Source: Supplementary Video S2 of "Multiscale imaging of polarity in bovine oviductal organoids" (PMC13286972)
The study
The authors grow organoids from bovine oviduct luminal cells and compare how several imaging methods show them in two conditions: embedded in extracellular matrix (ECM; called "apical-in"), or in suspension after the matrix is removed (called "apical-out").

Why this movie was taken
It is the live record of the suspension condition; a companion movie shows the embedded one. Organoids were freed from ECM, centrifuged and placed in medium in wells of a MIRI Culture Coin dish at 37 °C and 5% CO2. Transmitted-light brightfield, no stain or fluorescent marker, single panel. Images were taken every 5 min over a 48 h experiment; the printed clock runs from 5.8 h to 17.9 h in the usable frames. No scale bar is visible. The first and last frames look very different, so it is unsure whether one well is shown throughout.

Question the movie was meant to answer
How do organoids in suspension behave over time, in position, shape and outline?

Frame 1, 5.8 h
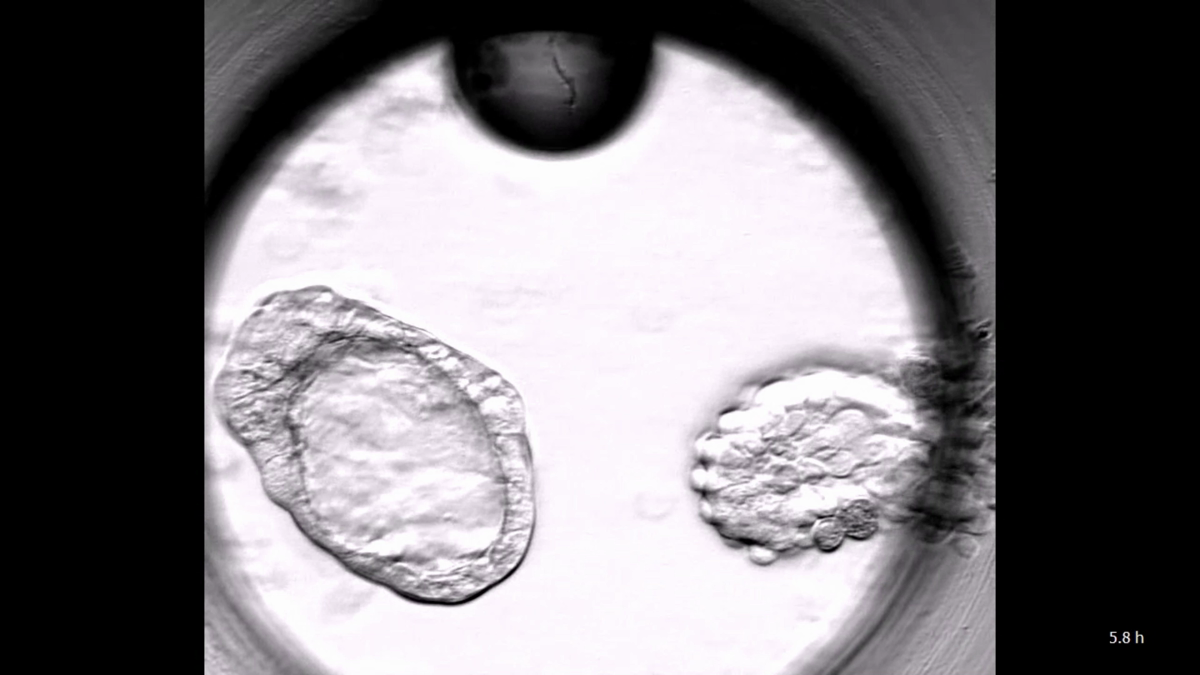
Oviduct epithelium is a single polarized layer of ciliated and secretory cells. Its apical faces, with cilia, secretions and ion transport, normally meet the lumen, and its basal faces grip the matrix through integrins. In ECM, organoids rebuild this as closed cysts, apical side inward, and ions pumped into the sealed cavity draw in water that keeps it inflated. Removing the matrix takes away the basal cue that orients the cells. In other epithelial organoids, suspension can then turn polarity outward, and exposed beating cilia can make organoids move. This movie tests how shape, outline and position respond.

At 5.8 h the two organoids are in different states. One is still a cyst: a continuous epithelial wall, thicker at one end, surrounds a large cavity, and its smooth outer edge implies that cell junctions hold and probably that the basal side still faces out. The other, against the well wall, shows no clear cavity, and its cells bulge individually like cobblestones. It may be reorganizing, collapsed or loosening after release; two darker, rounded cells at its margin are probably being shed or dying. Without a cilia or polarity marker, brightfield cannot settle which side faces out, and one frame cannot show motion.

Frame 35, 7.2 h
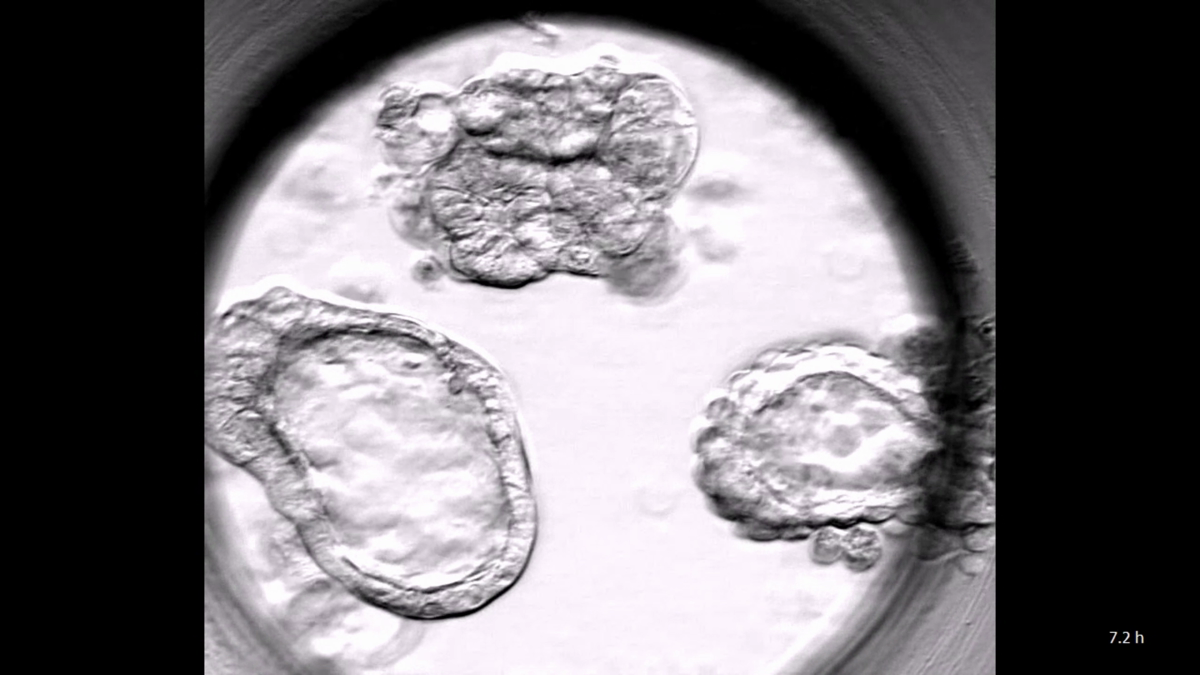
The organoids are not anchored in suspension, so they can be carried or swim. Between 6.5 and 6.6 h a third organoid, probably the blurred mass seen at the well edge since about 6.1 h, comes fully into view in a single 5 min step, then barely moves. Such an abrupt shift fits sliding or settling from the rim, or fluid displacement; the bubble there had already withdrawn by about 6.2 h, so its retreat may have freed the organoid but did not coincide with the move. Exposed cilia could contribute, but no beating is resolvable. Its epithelium is compact and lobed, and in one lobe cells converge radially on a centre, suggesting polarized cells around a narrow lumen or an infolded sheet. Clear, rounded sacs come into view beside the large cyst in the same step.

The organoid at the wall gradually reveals a rimmed cavity, so my earlier reading of no clear cavity probably reflected a view of its epithelial roof. Slight turning or a focal shift explains this as well as new fluid secretion; its two darker cells now sit outside the outline but remain attached. The large cyst shifts and tilts slightly yet stays inflated, implying that its epithelial seal holds. None of this demonstrates polarity reversal.

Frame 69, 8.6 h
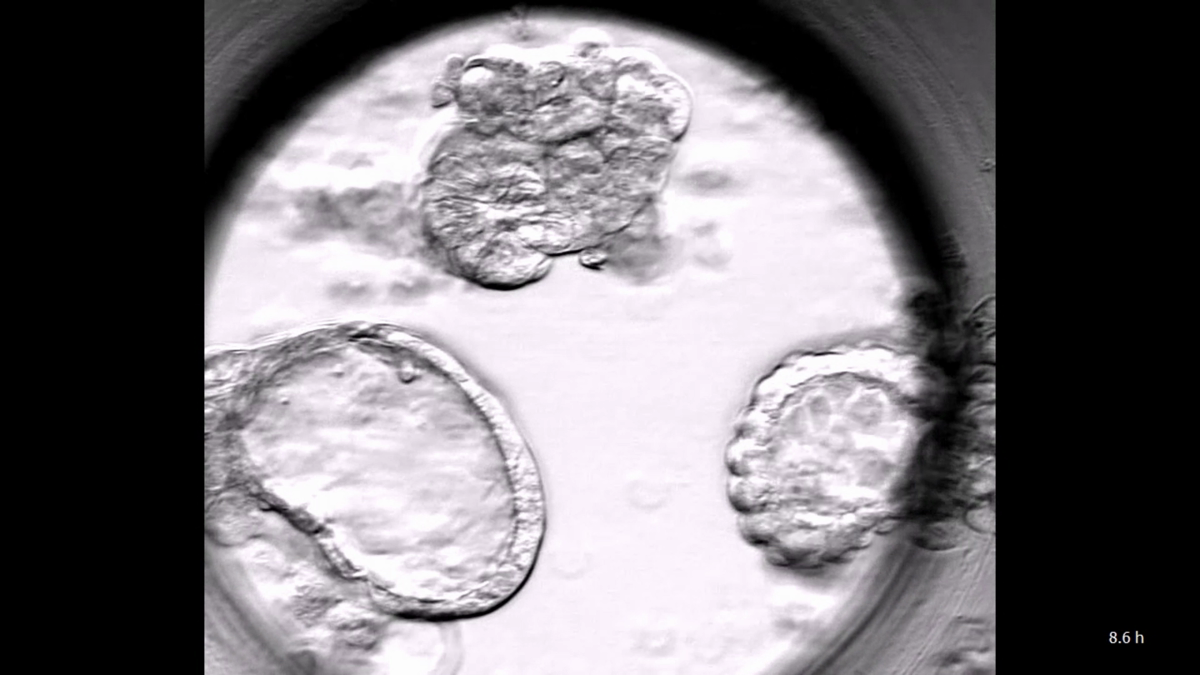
The organoids are shedding loosely held cells while their main epithelia stay together. Two darker cells on the wall-side organoid leave one after the other by 8.1 h. Between 7.9 and 8.1 h the compact organoid loses a whole marginal cluster, and a blurred mass appears beside it, probably that cluster settling out of focus. Weakened adhesion or death after matrix loss (anoikis) could explain this, as could debris left from release.

The compact organoid's thin-walled side lobe swells until about 8.4 h, then is abruptly smaller at 8.6 h. A small cyst leaking its fluid would do this, but the radial cell pattern blurs at the same time, so a sudden tilt is equally plausible.

The large cyst gradually shows a wider cavity and a thinner wall on one side, which fits continued fluid secretion or turning. A rounded body on its inner face may be a cell extruded into the lumen. The wall-side organoid rounds up with more regular cobbles, suggesting individual cells bulging at its surface; polarity remains unresolved.

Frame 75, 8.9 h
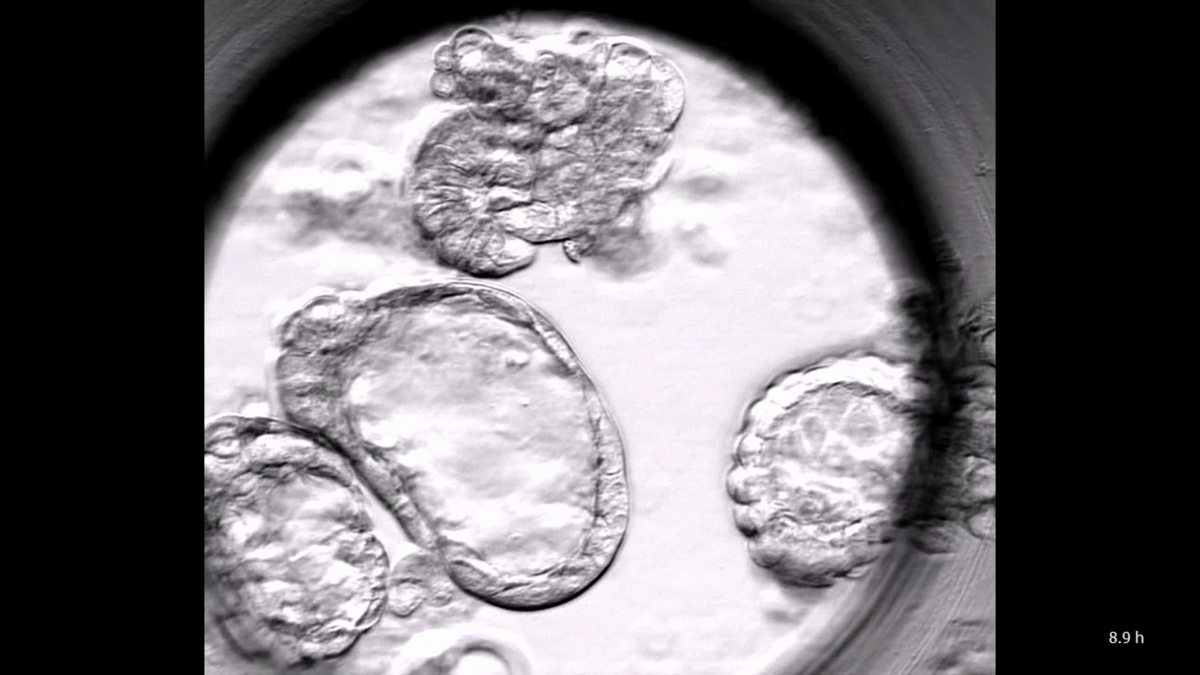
The organoids are rearranging as loose bodies, and two of them come into contact. Between 8.7 and 8.8 h a fourth organoid, with a folded, lobed wall around a cavity, arrives beside the large cyst, which moves toward the well centre in the same step; both then nearly stop. The wall-side organoid barely moves, so this is not a shift of the whole view. The newcomer sliding or settling in probably pushed the cyst aside, though fluid flow or cilia beating on an exposed surface could contribute.

The cyst also rolls slightly: the rounded body on its inner face now lies away from the rim, and its thick, lobed end becomes visible. It stays inflated where it presses on its neighbour, so its junctions still hold fluid in; the contact shows no sign of fusion.

The compact organoid shifts slightly by 8.9 h. Its radially arranged cells are clear again, so their earlier blurring was probably tilt or focus rather than lost organization.

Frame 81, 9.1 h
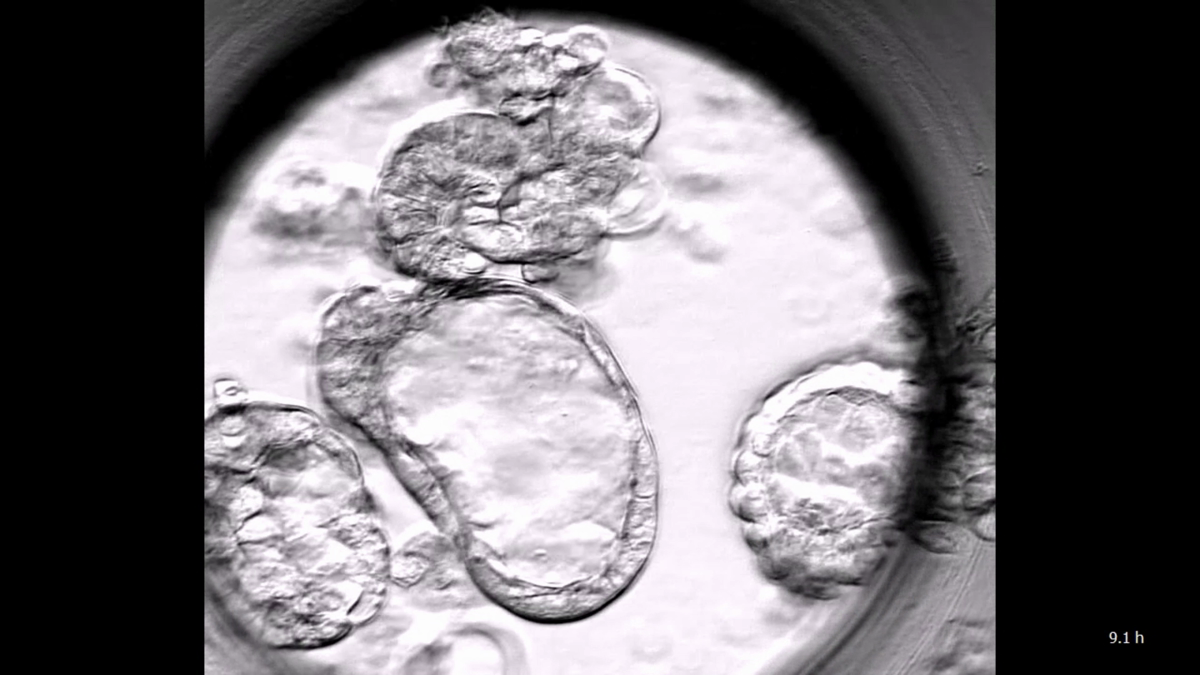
The organoids swap neighbours without sticking: the large cyst eases away from the fourth organoid, narrowing their contact, while the compact organoid comes down against its other side and slightly overlaps it by 9.1 h. The cyst slides toward the well centre early, and the compact organoid turns and shifts the opposite way mainly later, while the wall-side organoid hardly moves. Uniform flow would not do this; local pushing, settling or cilia-driven drag could. The easy separation argues against firm adhesion so far. The cyst elongates slightly but stays inflated, so its wall yields without leaking.

As the compact organoid turns, two thin-walled, clear lobes show at its side and a deep cleft sets off its upper cell mass. This may be loosening, but rotation alone could reveal it, and the lobes' reappearance favours tilt over leakage at 8.6 h. Its radial cells now frame a sharper branching cleft, consistent with a narrow lumen or folded epithelium; which face is apical remains unknown.

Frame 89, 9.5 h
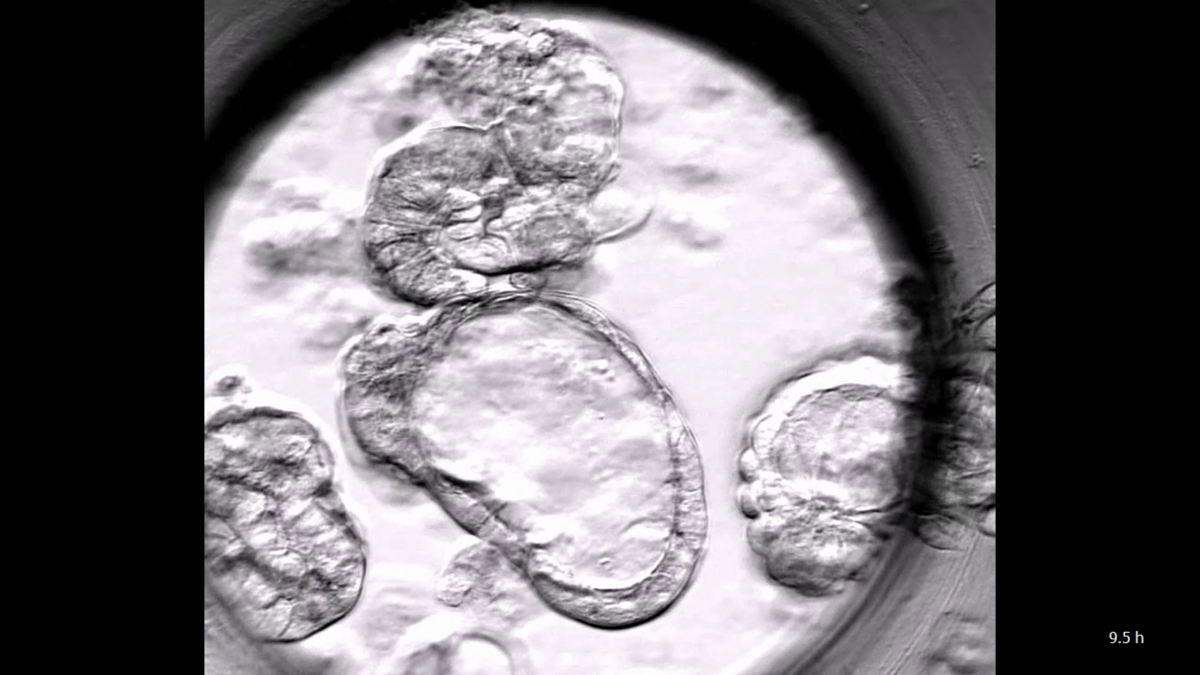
The large cyst is now free of the fourth organoid, so their contact was passive rather than adhesive. It slides away and turns mostly before 9.3 h, then nearly stops, still inflated. A small cell cluster beside its thinner flank travels with it, so that fragment is probably stuck to the cyst or dragged beneath it.

The fourth organoid moves later, between 9.3 and 9.4 h, shifting toward the well edge as its pale cavity gives way to darker, folded epithelium. Rolling onto another face explains so abrupt a change best, though partial collapse from fluid loss is possible. With the cyst already clear, direct pushing cannot explain this move; settling, local flow or cilia could.

The compact organoid follows the cyst, stays in contact with it and rolls, blurring the cleft beneath its upper mass; that cleft was therefore probably not a sign of loosening. Its radial cells persist. The wall-side organoid gradually shows a rounder cavity above a bulging cell mass, again compatible with turning. Polarity remains unresolved.

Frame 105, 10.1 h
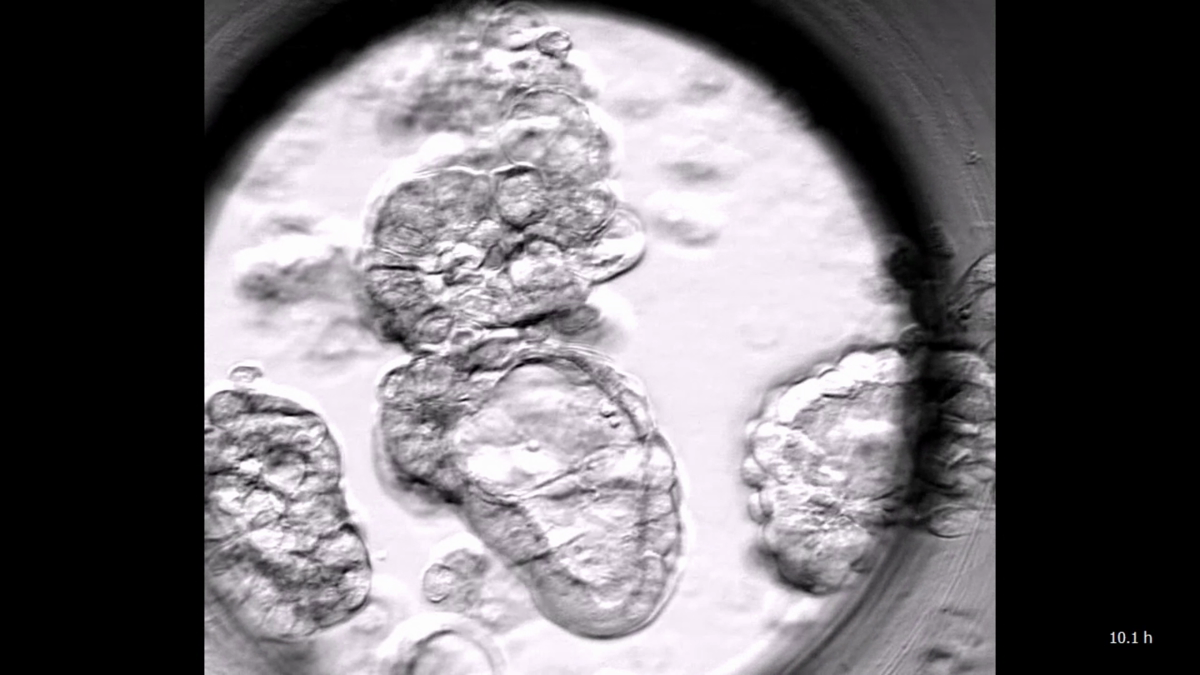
The large cyst is losing its internal volume, the first clear shape change that rolling cannot explain. Individual cells begin to bulge along its thinner flank by about 9.8 h, while it is still inflated. Between 9.9 and 10.0 h its whole outline shrinks quickly, and by 10.1 h its wall is folded across the cavity and scalloped. Fluid escaping through loosened junctions, probably aided by actomyosin contraction, fits this best; resorption alone would probably be slower. No rupture is visible, and the wall stays continuous.

The other organoids turn more cobbled over the same period, with separate rounded cells standing out. A focal shift may add to this, but it would not shrink the cyst. The synchrony suggests a shared trigger, perhaps weakening adhesion or a change in the medium. The compact organoid follows the retreating cyst and keeps or regains contact, while its radial cell pattern fades, this time probably through cell rounding as well as tilt. Collapse could precede polarity reversal, but none is shown.

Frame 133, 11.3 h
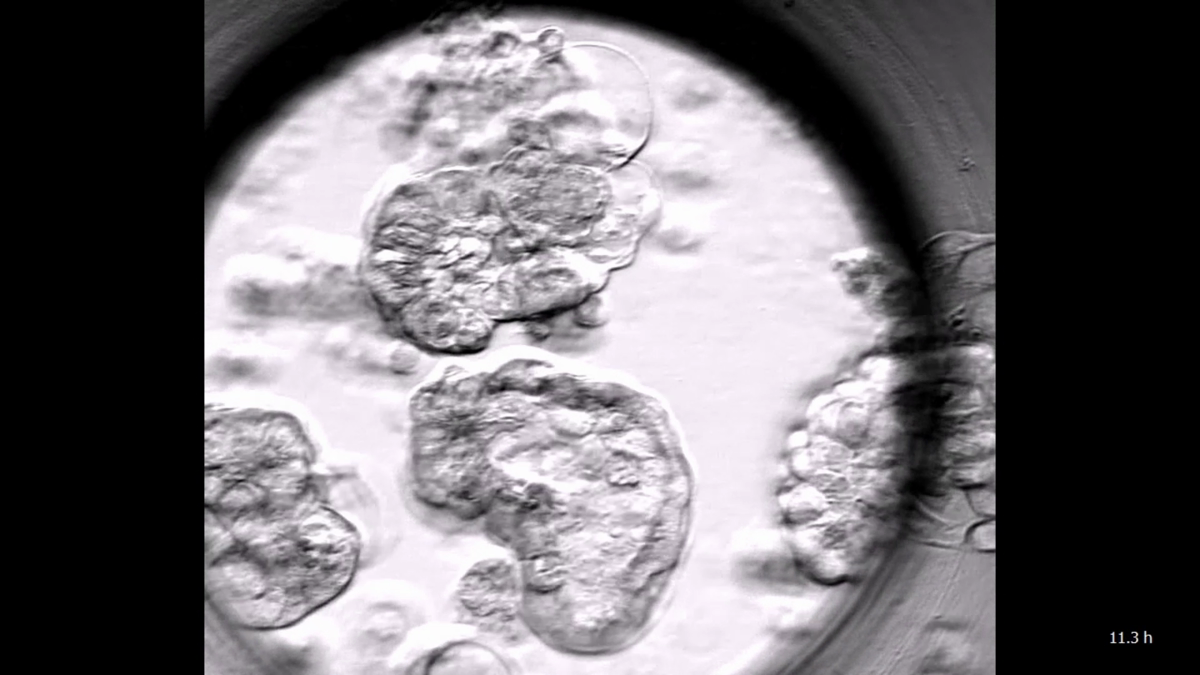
The large cyst refills a little and then collapses again. Between 10.1 and 11.1 h its outline grows by nearly a tenth, with folds still crossing the cavity and a rounded body appearing at its thinner flank; then within about 5 min, at 11.1 h, it loses the same amount. By 11.3 h that flank is deeply indented, the cavity is cluttered and narrowed, and the outline is kidney-shaped. Slow growth followed by sudden loss fits fluid pumped in behind a weak seal that leaks again, probably with contraction of the wall; pancreatic organoids also inflate and then suddenly collapse (PMC7903752). Rolling may contribute. Contact with the compact organoid is lost in the same step, so that pairing also looks weakly adhesive.

Elsewhere, fluid is probably entering very thin-walled pockets. A clear blister on the compact organoid's upper lobe balloons mostly between 10.1 and 10.3 h, a second beside it enlarges gradually, and another appears along the fourth organoid, which ends up cleft into two lobes. These could be stretched epithelium or giant blebs from injured cells; brightfield cannot distinguish them.

The compact organoid's outline smooths and its radial cells reappear, so the earlier fading was probably tilt more than cell rounding. The wall-side organoid recedes toward the wall, still cobbled. Polarity reversal remains unproven.

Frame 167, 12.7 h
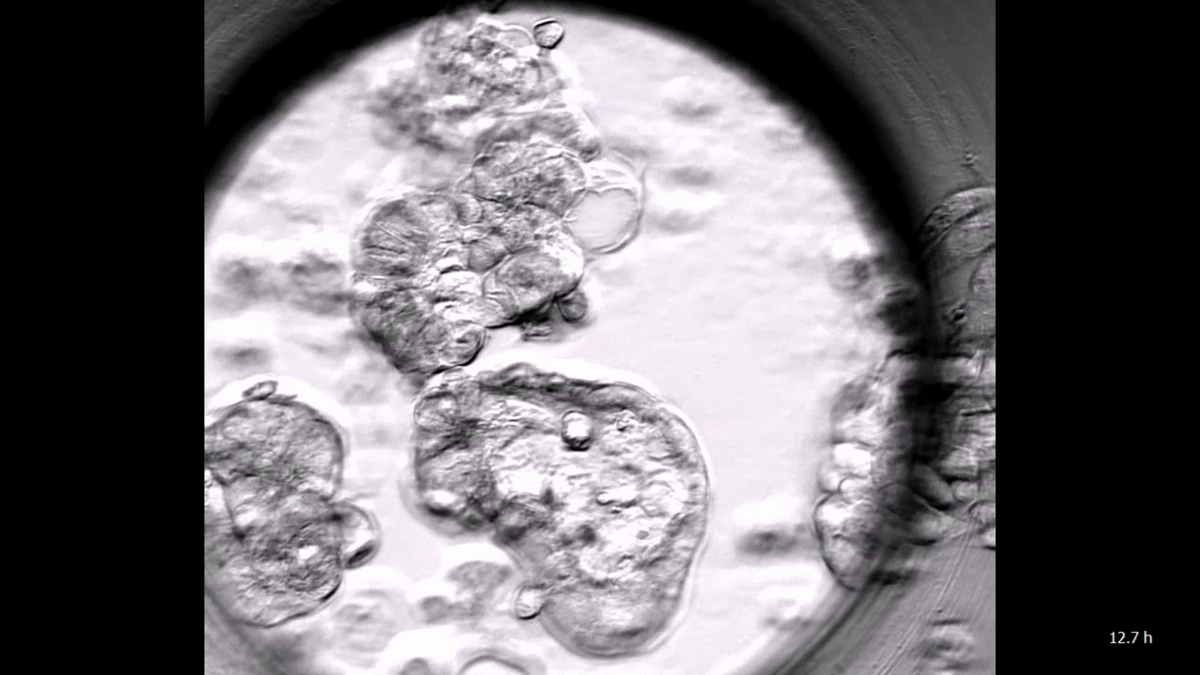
The large cyst goes on emptying, then refills. Its outline shrinks by about another tenth until 11.5 h, when rounded cells crowd the cavity view, and then grows steadily by nearly a fifth up to 12.7 h. The side indentation becomes shallower meanwhile, and after about 12.2 h the cluttered cavity clears and the folded wall is sharply outlined. Such regular growth fits ion-driven water entry behind junctions that have sealed again; rolling may add to the changed view. A bright rounded body that becomes obvious in the cavity view by 12.7 h is probably a shed cell, though it may lie above or below the cyst.

The thin-walled blisters prove short-lived. The upper one fades by 11.7 h, while the one beside the compact organoid swells until about 12.4 h, then is much smaller by 12.6 h, with a rounder vesicle inside a slack outer membrane. Filling and leaking of stretched epithelium or giant blebs would explain this, with tilt contributing.

The compact organoid becomes more deeply lobed and touches the cyst again from about 12.0 h; one lobe shows a clear fan of elongated cells, so epithelial organization persists. The fourth organoid drifts inward, then abruptly turns after 12.5 h, exposing a vesicle at its cleft. The wall-side organoid slips further behind the rim. Polarity remains unresolved.

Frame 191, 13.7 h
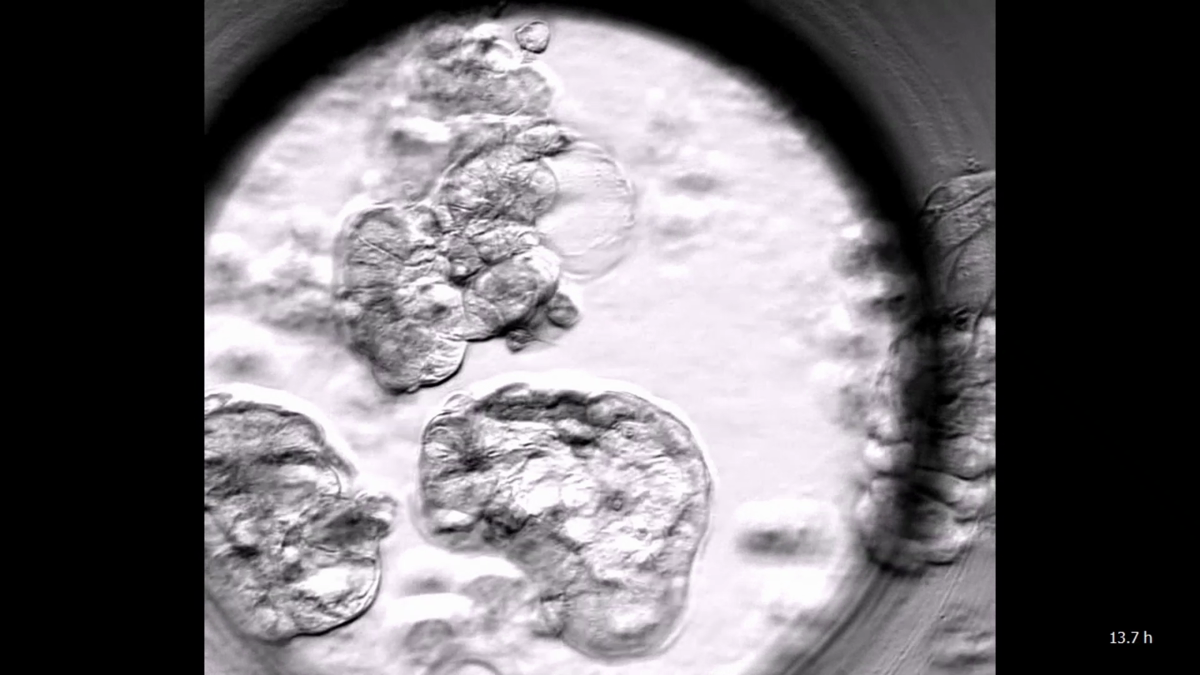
The large cyst swells further and then begins to leak again. Its outline grows by nearly a tenth between 12.7 and 13.6 h, then loses more than a tenth in the last 5 min step, to 13.7 h, which a slow change such as resorption would hardly do. Pressure opening weakened junctions would fit; no rupture is visible, and the wall stays continuous. In its thick end the cell borders converge more sharply on a dark point, forming a rosette. Cells drawing together around a small lumen or infolding, probably by actomyosin contraction, would do this, but the bright rounded body shifts into the dark wall fold, so slight rolling could also reveal it.

The clear blister on the compact organoid becomes much larger and rounder again, mainly after 13.1 h, with a fainter outer membrane around it. Fluid entry into stretched epithelium or a giant bleb fits, with tilt or focus contributing. This organoid parts from the cyst by 13.7 h, again without sticking.

The fourth organoid's cleft vesicle disappears by 12.9 h; a dark cell mass then emerges there and bright spaces open inside. Turning, extrusion of dying cells or fluid accumulation could contribute. Polarity remains unresolved.

